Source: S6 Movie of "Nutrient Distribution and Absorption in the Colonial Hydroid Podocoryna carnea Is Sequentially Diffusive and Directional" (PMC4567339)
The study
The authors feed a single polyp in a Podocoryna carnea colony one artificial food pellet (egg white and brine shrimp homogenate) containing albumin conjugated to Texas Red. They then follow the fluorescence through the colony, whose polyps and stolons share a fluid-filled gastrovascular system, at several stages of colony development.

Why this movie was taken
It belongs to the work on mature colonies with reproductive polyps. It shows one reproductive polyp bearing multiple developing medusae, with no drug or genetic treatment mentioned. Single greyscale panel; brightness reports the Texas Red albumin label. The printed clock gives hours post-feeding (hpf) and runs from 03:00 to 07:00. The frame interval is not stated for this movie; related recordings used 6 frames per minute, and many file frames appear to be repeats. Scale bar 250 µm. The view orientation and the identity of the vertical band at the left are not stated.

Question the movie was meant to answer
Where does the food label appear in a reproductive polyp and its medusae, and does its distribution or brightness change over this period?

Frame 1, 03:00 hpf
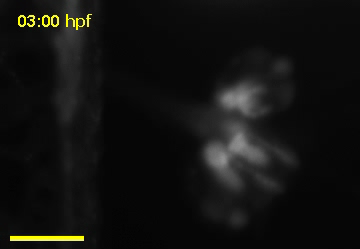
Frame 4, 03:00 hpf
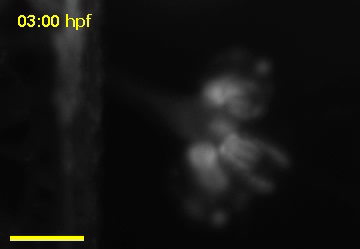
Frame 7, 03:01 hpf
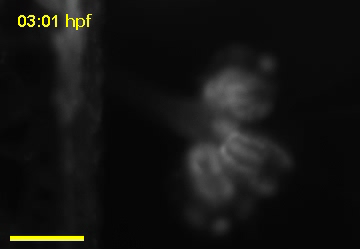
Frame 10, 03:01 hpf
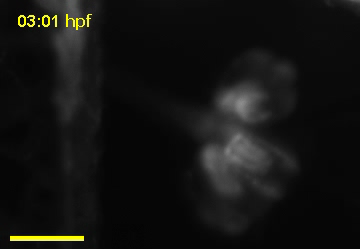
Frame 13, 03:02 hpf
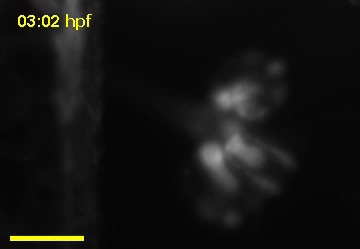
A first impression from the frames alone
Medusa buds concentrate food label far above their parent polyp and keep gaining it for hours. Frames show the manubria, radial canal-like arms and tentacle bulb-like spots already much brighter than the column at 03:00. The cycle-averaged cluster signal then rises by roughly half by 07:00 (earlier notes) while the dark surround dims. A shared gut should expose both tissues to similar fluid. Inference: bud gastrodermis has higher uptake capacity or slower breakdown than column gastrodermis, so the buds act as a nutrient sink. Alternatives are thicker or folded tissue, slow bud rotation or better focus, and loss of self-quenching as the albumin is digested.

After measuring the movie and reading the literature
Jellyfish buds outshine their parent polyp
In one hydroid reproductive polyp the jellyfish buds carry far more food label than the stalk, much as the authors report for medusae, and they brighten over four hours, but this single movie cannot show whether that is new label, a changing view or a change in the dye.

The tests that would decide this are missing: label per cell or volume, a tracer that does not quench, and an illumination map. What follows is one polyp in one movie; none of the two other movies I opened shows medusae.

A hydroid colony shares one gut, so food eaten by one polyp can feed jellyfish buds on another. Here 3 of 3 bud regions glow far more than the stalk that bears them, in every quarter-hour from 3 to 7 hours after feeding: about six times on a common background, nine to fourteen times with stray bud light removed from the stalk. The authors already report that medusae outshine stolons fivefold and unfed polyps by 1.75-fold or more, and credit absorbing surface and soft canals. Only the comparison with the buds' own stalk is added.

All 3 bud regions also brighten, by 25 to 59% in flux. Cluster flux rises 75%, or 57% without a threshold, while mean brightness of lit tissue rises 26% and lit area 40%. The view changes: sharpness climbs by two thirds, the polyp drifts and the lower-left bud turns. Counting from 3.5 hours, the upper bud's peak does not rise at all (0.99).

Against a pure viewing effect: blur matching leaves the flux rise and the stalk's rise intact, and position-matched early and late frames still differ by 41%. These do not correct for rotation or for one bud shading another, so I give the changing view about even odds.

Do buds outgain their stalk? The answer depends on the baseline. With local background removed, the stalk rises 1.7-fold and no bud-to-stalk trend is significant; without it the stalk rises 6% and 2 of 3 bud regions outgain it. A growing bud sink is therefore neither shown nor excluded.

The rise runs against the paper, which plots medusa-bearing polyps declining after 2.5 hours and reports no late increase in them, citing this movie alongside. The authors warn that pose makes such colonies the most variable view. Late uptake (20%) and dye brightening as albumin is digested (15%; seen in vitro with another dye) remain open. Higher uptake per bud cell, the first reader's mechanism, is untested.

The enrichment is ordinary and published. What remains is a modest mismatch between one movie and its figure, which the raw replicate sequences that the authors deposited could settle.

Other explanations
1) Real late gain of label, whole polyp or buds. For: 3 of 3 bud regions rise, +41% in position-matched pairs, and with raw column background 2 of 3 regions outgain the column. Against: paper says lumen label is cleared by 2-3 hpf, and the medusa-bearing polyps it plots (15 by its legend) decline after 2.5 hpf. About 20%.
2) Loss of self-quenching during digestion. For: parallel gain without new label; heavily BODIPY-loaded BSA gained 3.5-fold with proteinase K in wells. Against: different dye and loading; the same label declines in other polyps. About 15%.
3) Higher uptake or slower loss per bud cell. For: steep contrast; Fig 14B ratios of medusae to other tissues edge up from 2.5 to 4.5 hpf. Against: tissue amount can explain it; halo-corrected peak ratio falls from 13-14 to 9-10. Untested; not exclusive with the others, 20% as an added contributor.
4) Uneven illumination. For: cluster drifts about 35 px left. Against: position-matched pairs still rise. About 8%; no flat-field image.
5) Display rescaling per frame. Against: peaks swing freely each cycle and lower-band flux is flat. Under 5%.

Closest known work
PMC4567339 (source; opened): nearest result. Same: label enrichment in medusae and nutrients directed to reproduction. Different: compares with stolons and other polyps rather than the parent column, and reports decline after 2.5 hpf. What is left as new: the bud-to-column ratio in one polyp and a rise from 3 to 7 hpf of undecided cause.
PMC4883360 (opened in passages): heavily dyed BSA brightens on protease digestion in vitro; a precedent for the quenching rival only, with a different dye and no animal.
PMC4659590 (not opened, search abstract only): blebbistatin and gastrovascular flow in this species; the abstract mentions no label in buds.
Searches found no other paper on food label in medusa buds.

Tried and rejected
Left band as dimming control: rejected, it drifts and blurs. Fixed-position column sampling: rejected, cluster moves toward it. Position regression: explained 19% of variance, then the script failed on an empty window; replaced by matched pairs. Focus alone as the cause of the bud or column rise: rejected by blur. My first statement that the column clearly rises as much as the buds: withdrawn, since x1.70 holds only with flank subtraction and x1.06 without. 'Bud/column ratio stays near 6 throughout': narrowed to the two ends, and to about 13 falling to 9 with halo removed.

